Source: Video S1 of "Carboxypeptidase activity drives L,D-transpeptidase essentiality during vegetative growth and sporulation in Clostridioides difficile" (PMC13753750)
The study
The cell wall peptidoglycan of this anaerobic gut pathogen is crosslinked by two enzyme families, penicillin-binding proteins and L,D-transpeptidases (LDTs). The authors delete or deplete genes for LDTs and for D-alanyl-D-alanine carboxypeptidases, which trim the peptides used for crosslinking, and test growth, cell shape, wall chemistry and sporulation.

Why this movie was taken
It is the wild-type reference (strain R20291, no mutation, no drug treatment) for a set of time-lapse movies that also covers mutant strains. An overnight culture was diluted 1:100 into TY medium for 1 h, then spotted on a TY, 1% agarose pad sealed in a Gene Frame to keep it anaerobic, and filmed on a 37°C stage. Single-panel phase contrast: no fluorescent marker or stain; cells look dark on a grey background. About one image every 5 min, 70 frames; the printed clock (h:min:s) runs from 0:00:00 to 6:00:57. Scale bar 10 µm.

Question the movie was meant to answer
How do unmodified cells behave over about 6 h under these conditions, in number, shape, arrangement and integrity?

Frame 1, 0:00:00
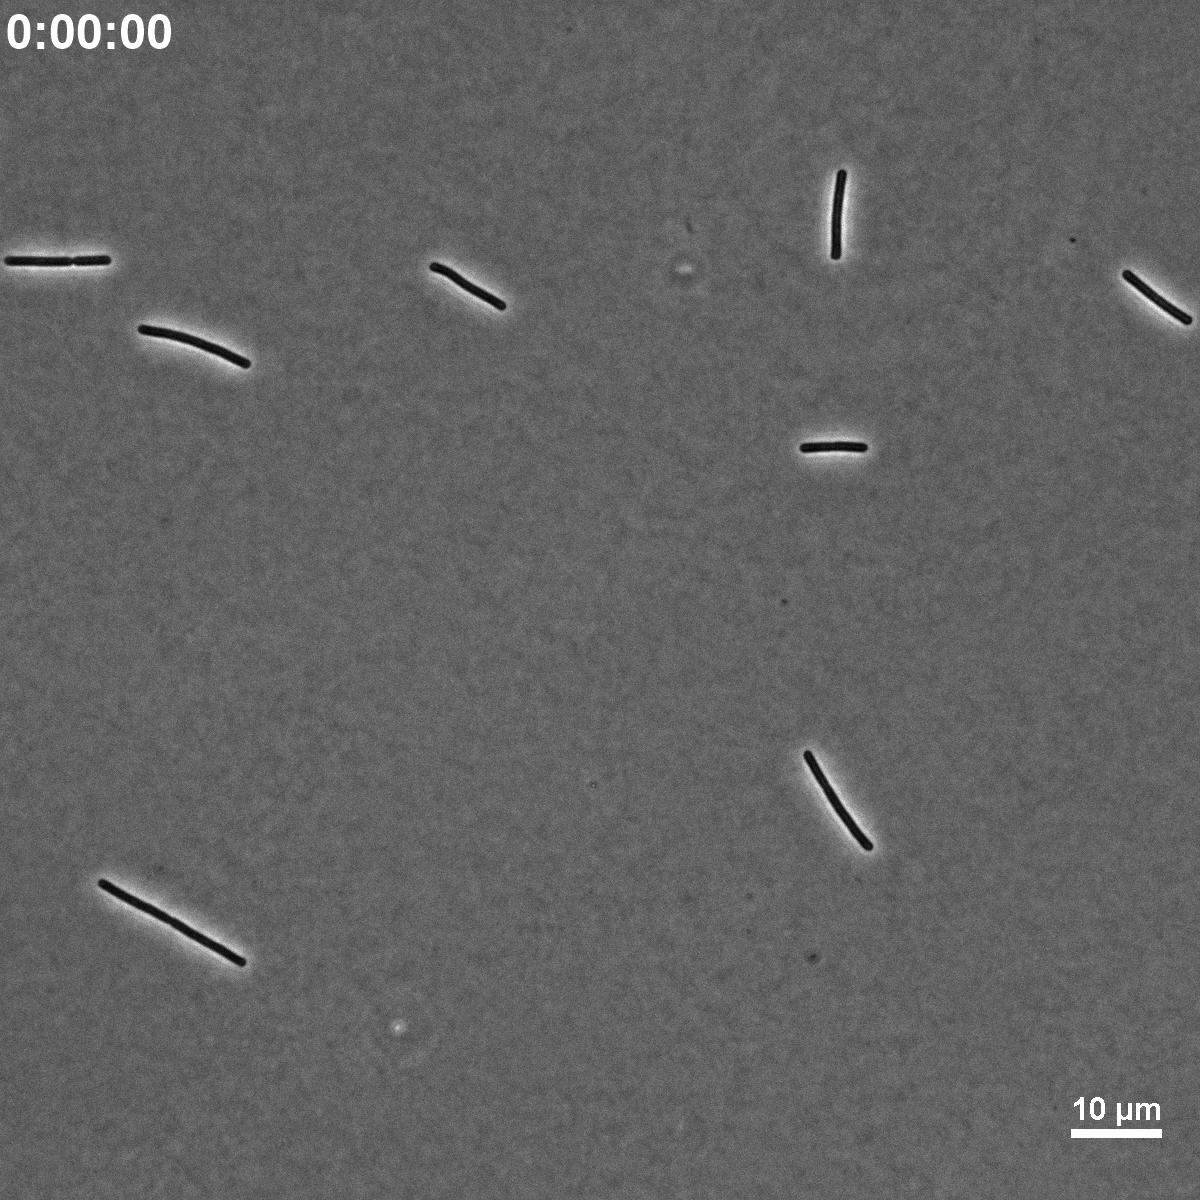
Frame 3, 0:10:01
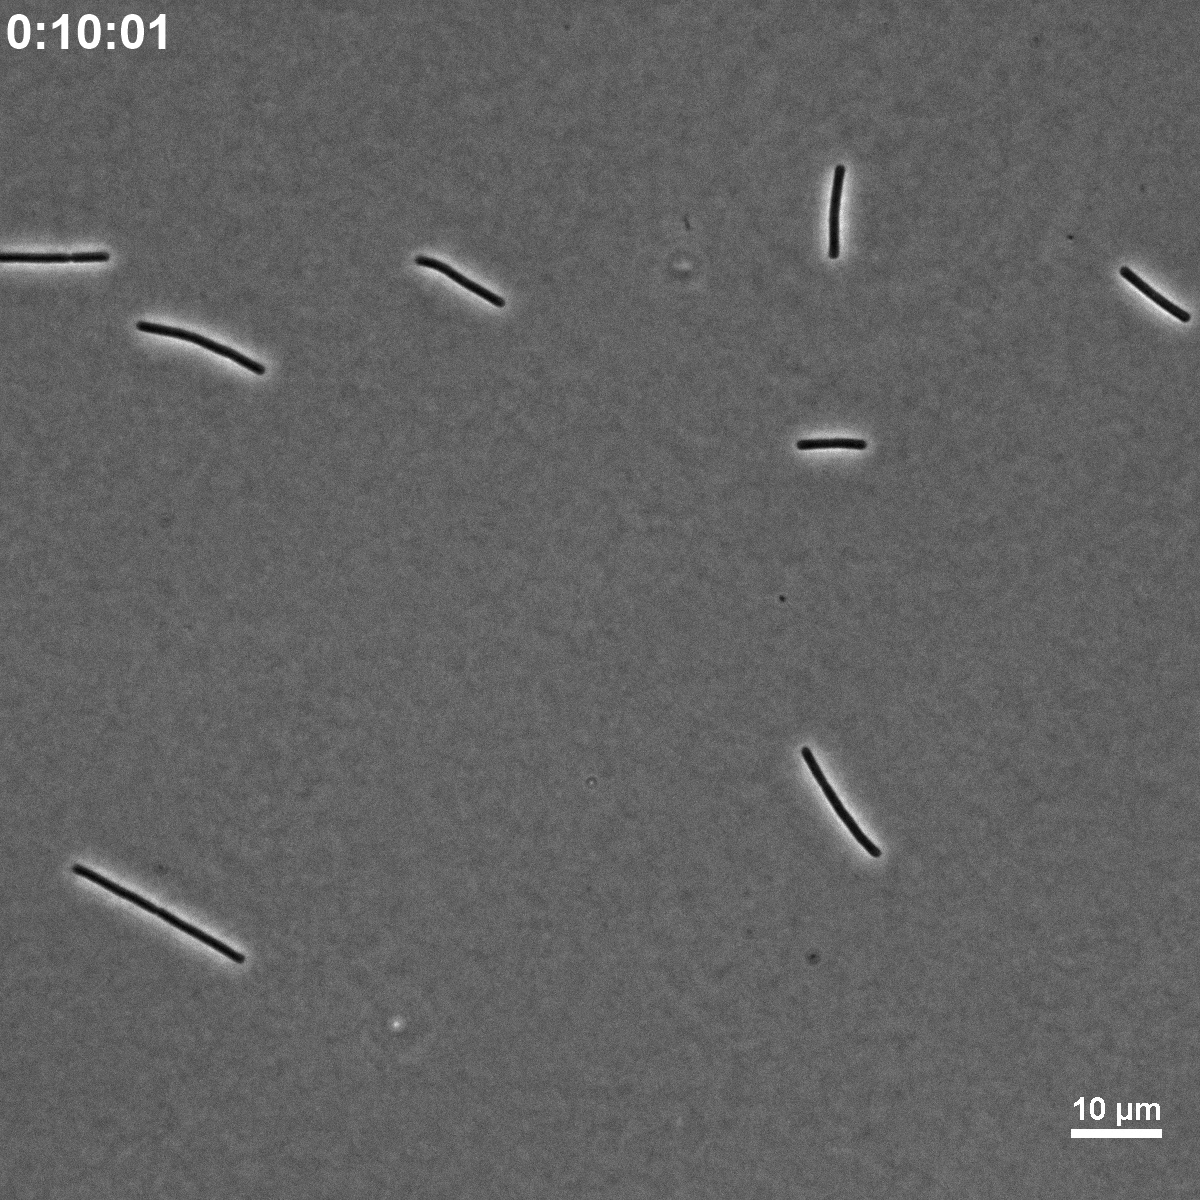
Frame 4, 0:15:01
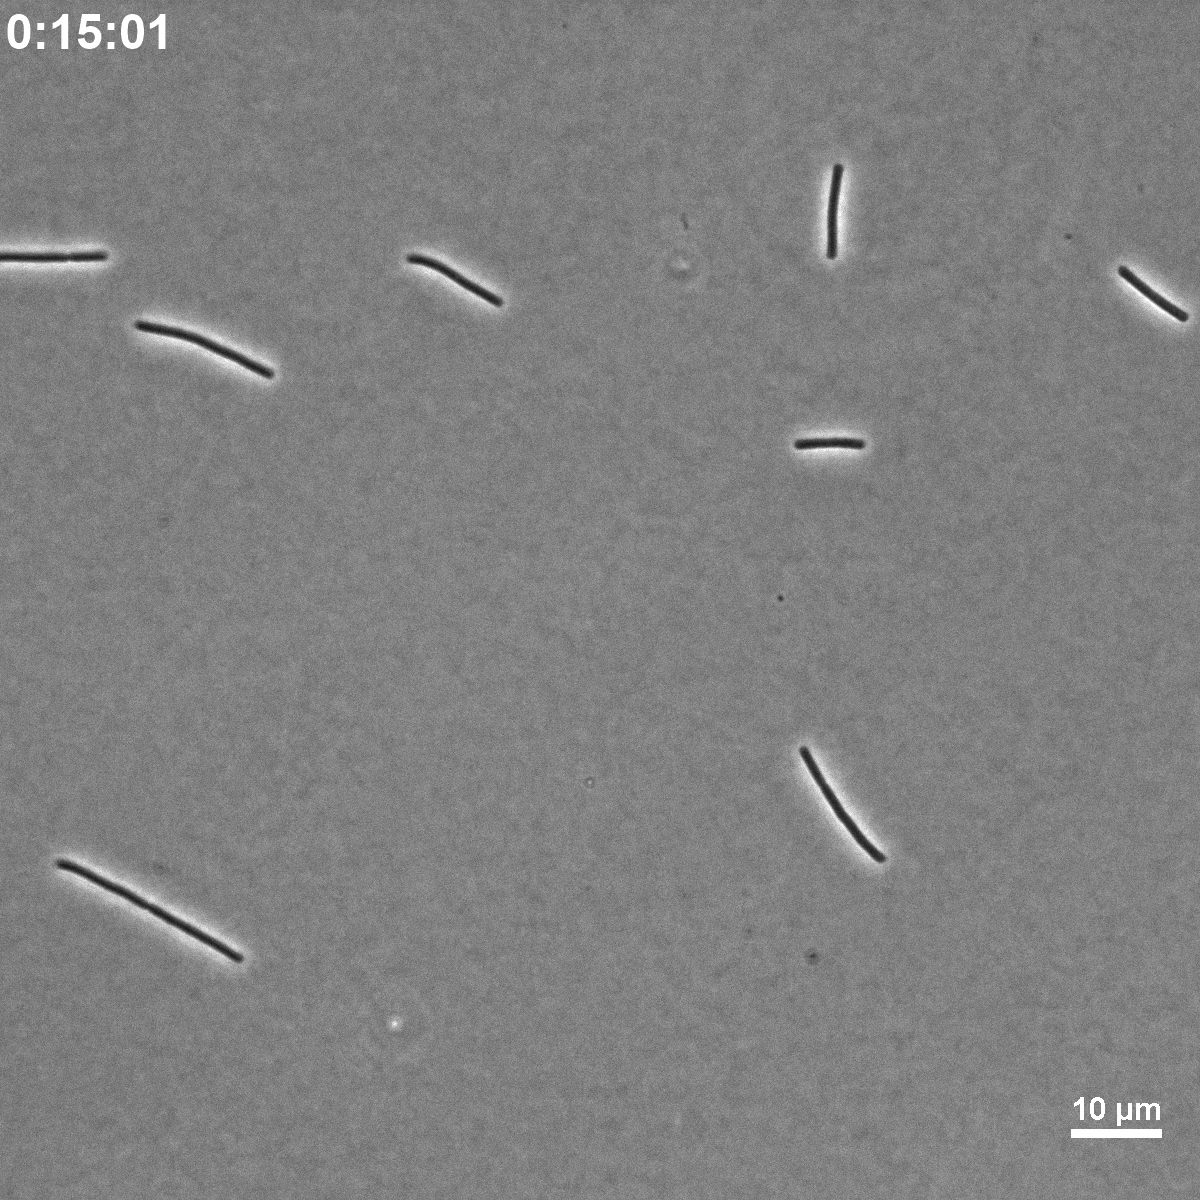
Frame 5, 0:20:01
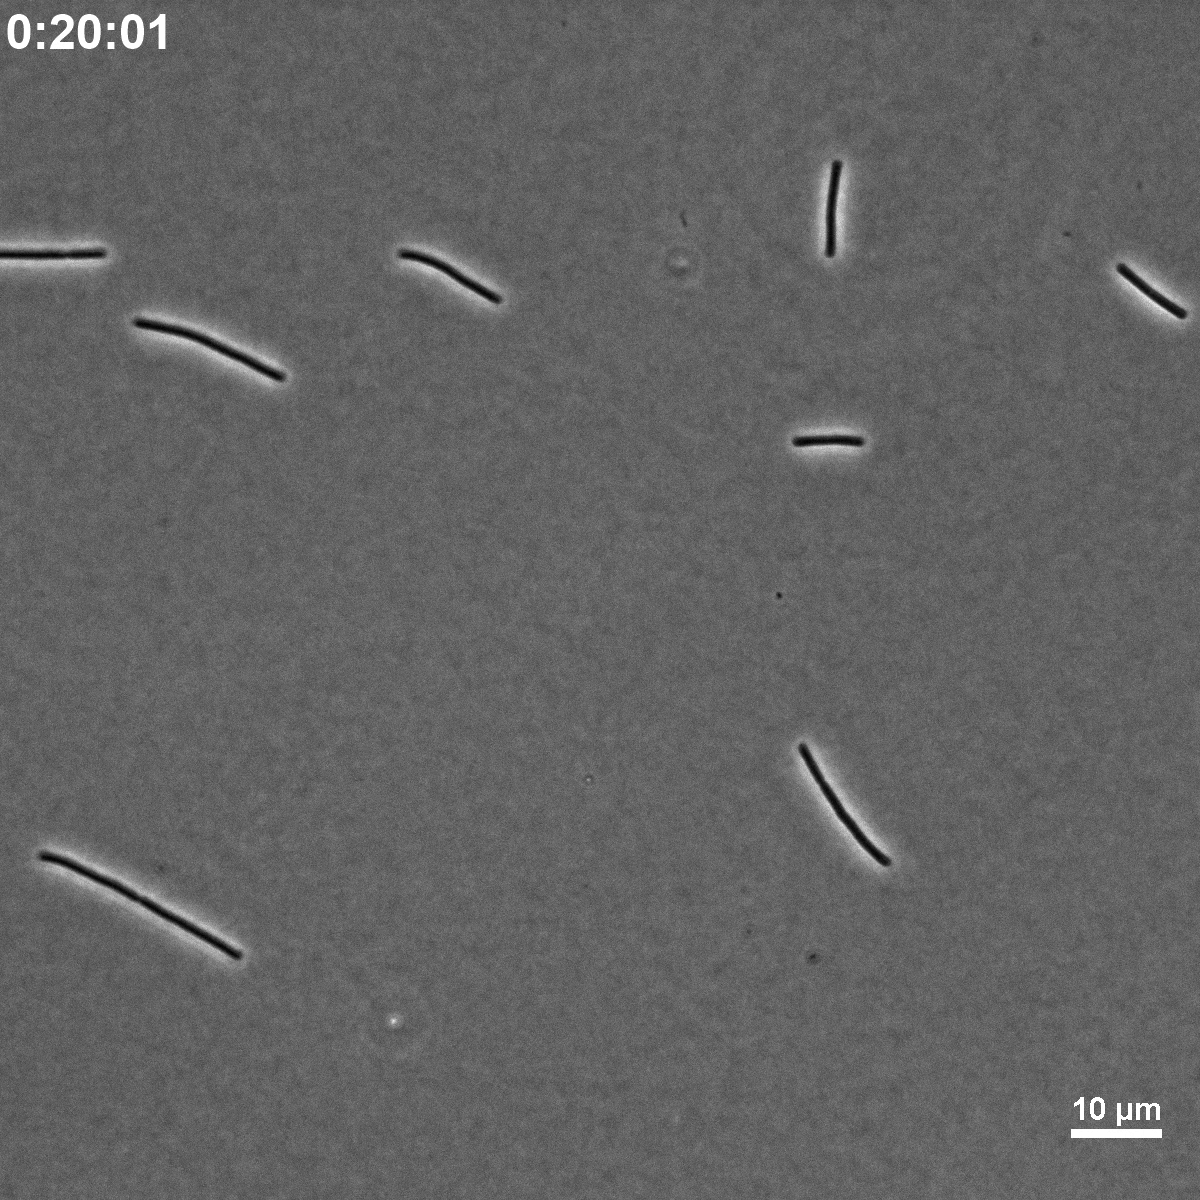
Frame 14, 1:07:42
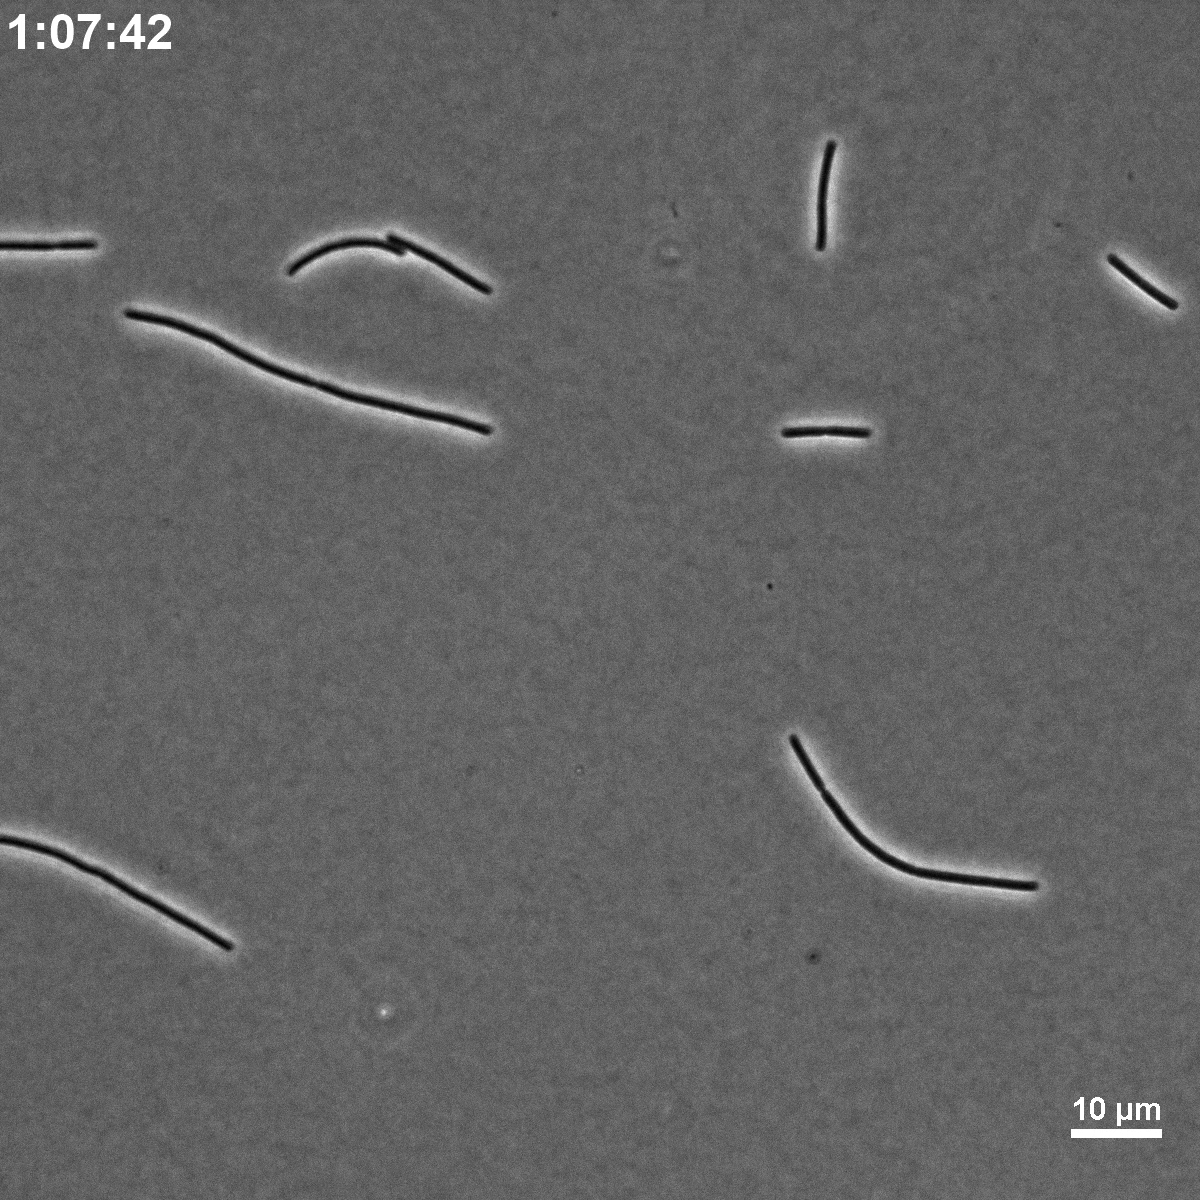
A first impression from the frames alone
Each growing founder keeps one pole fixed while the other pole does the travelling; two of these poles appear to stay put for about six hours. Seen: after allowing for whole-field drift (the isolated cell is a reference), one end of each growing founder stays within about a micrometre for as long as I can follow it, while the other end advances. The lower bundle's side-cell tip appears to hold its place from the first to the last frame, even when neighbouring cells are pressed against it after about 5:35. The upright lineage's tip also stays put. Established: a rod that inserts wall along its length on a uniformly sticky surface should advance at both ends. Inference: each founder may have one adhesive pole, perhaps the old pole carrying surface polymer or appendages, or wall growth may be weak near that pole. The notes suggested uneven grip on the agarose, but chance grip should leave some rods extending at both ends, and none clearly does. Only six growing founders can be judged.

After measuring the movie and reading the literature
Growing gut bacteria stay pinned at one end
In one film of normal C. difficile, four of six growing rods keep one end fixed to within about 0.2 micrometres while the other end does the travelling, and the other two become fixed after about 45 minutes, whereas eight of nine rods in a film of one mutant extend at both ends.

Counts against the claim come first. One end is fixed from the start in 4 of 6 wild-type founders, not all. In the other movies 8 of 9 dacAC rods and 2 of 3 dacAC ldt rods extend at both ends. Pole age, wall labelling and adhesin mutants, which the explanation needs, cannot be tested in these films.

A rod that adds wall along its length and lies loosely on a surface should push both ends outward. After correcting about 70 px of field drift with four debris landmarks, checked against an idle cell left out of the fit, four founders hold one pole within about 0.2 um while the other travels 10 to 60 um. The upright and the short rod advance almost equally at both ends for about 45 min; one pole then stops and the other does nearly all the travelling. The lower tip keeps its place within about 0.15 um to frame 67 and is pushed off by frame 70; the upright tip keeps within about 0.3 um from frame 16 to the last frame.

Is the fixed end held, or is there no growth beside it? In all five founders where a septum can be followed, the piece between fixed pole and septum lengthens, in three at the same relative rate as the rest; in two it grows more slowly. In four of six the stationary point is at the tip itself, and pinned tips face different directions. This supports a local hold. Growth in the last micrometre beside the pole is below what septa can resolve.

Each of the other three films has one pinned founder. The dacAC one holds within about 0.1 um in most frames (0.3-0.9 um registration error at frames 3-4), then lets go at frames 19-20; the dacAC ldt one lets go at about frame 18, as a sister slides past; the LDT-depletion one holds to frame 26. A hold that forms late in two wild-type rods and breaks in two mutant rods behaves like an adhesion or snag, not like a dead zone of wall. Whether wild type truly holds more often is open: one slide per strain, P = 0.089 on the strict count.

The passages read in the source paper describe growth, shape and lysis only; its Fig 3 could not be opened. One-pole adhesion in growing rods is known for E. coli and P. aeruginosa (PMC5856753). I found no report for C. difficile in a limited search. This is a new case of a known kind, in six rods of one field.

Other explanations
1. No wall growth near the fixed pole (about 5% as the general cause). Five of 5 measurable founders lengthen between fixed pole and first septum, which speaks against it at septum resolution; growth within the last micrometre or so next to the pole cannot be resolved. Slower growth on the pinned side is real in 2 of 5.
2. Uneven friction or a physical snag on this pad (about 15%). Graded friction should put the stationary point part-way along the rod, as in dacAC (smaller-end share 0.20-0.49 in 8 of 9); wild type has four at 0.006-0.012. One slide only, so a pad or spotting effect remains possible.
3. Drift or registration artefact (<2% for wild type). Held-out cell agrees. dacAC registration is worse, with one tip wrongly shifted by up to 0.9 um at frames 3-4, but its two-ended movements are several um.
4. Gliding or pilus motility (<5%). The curved rod gains 14.8 um in length while its moving tip advances 14.3 um.
5. Wild type versus dacAC difference is biological rather than slide-to-slide (about 25%). Fisher P = 0.089 on the strict count (4/6 v 1/9), 0.0014 only if late-pinned rods are included (6/6 v 1/9). Rods on one slide are not independent, and dacAC rods could be judged for a shorter time, so late pinning might have been missed there.

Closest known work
PMC5856753 (opened, passages read; Duvernoy et al. 2018) is the nearest. Same: isolated E. coli and P. aeruginosa growing between agarose and glass shift their centre of mass because adhesion is polar (asymmetry 0 uniform to 0.5 polar); adhesion is stronger at the old pole, links form on poles with time and break under force. That covers one-sided advance, late onset and release. Left as new: C. difficile, a Gram-positive anaerobe; near-complete asymmetry from the start in 4 of 6 founders; two tips holding more than 4.5 h. Pole age and adhesin are unknown here.

PMC12140426 (opened, passages read): Gene Frame time-lapse of C. difficile including R20291; elongation rate and chaining. Nothing on a stationary pole in the passages returned.

PMC9556784 (type IV pili and microcolony/biofilm formation in C. difficile) and PMC10714722 (flagellin in mucosal attachment): not opened, abstract openings only.

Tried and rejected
Camera-fixed dust was rejected as a landmark. The first dacAC registration failed when landmarks were lost, and was redone to frame 26 with consensus landmarks. A check returned no output and a check was an empty check. Automatic endpoints after cells merge jump meaninglessly and were not used (short rod after frame 19, lower rod from frame 29, curved rod's moving end after about frame 14). Not scored: clustered cells in the LDT-depletion movie, the bottom group in dacAC, the three-cell group in dacAC ldt. One dacAC ldt founder counted as two-ended (q) is already a two-cell pair, so that 1 of 3 is weak. dacAC rods were scored near frame 11, about when sister cells begin to slide. My first reading that the mutant tips stayed pinned was corrected: dacAC rod e holds to frame 18 and has moved about 2.4 um by frame 20; dacAC ldt rod r holds to about frame 17 and then drifts about 2 um by frame 24, starting as a sister slides past it. Six literature searches found no polar-adhesion report for C. difficile or other Gram-positive rods, a limited search.

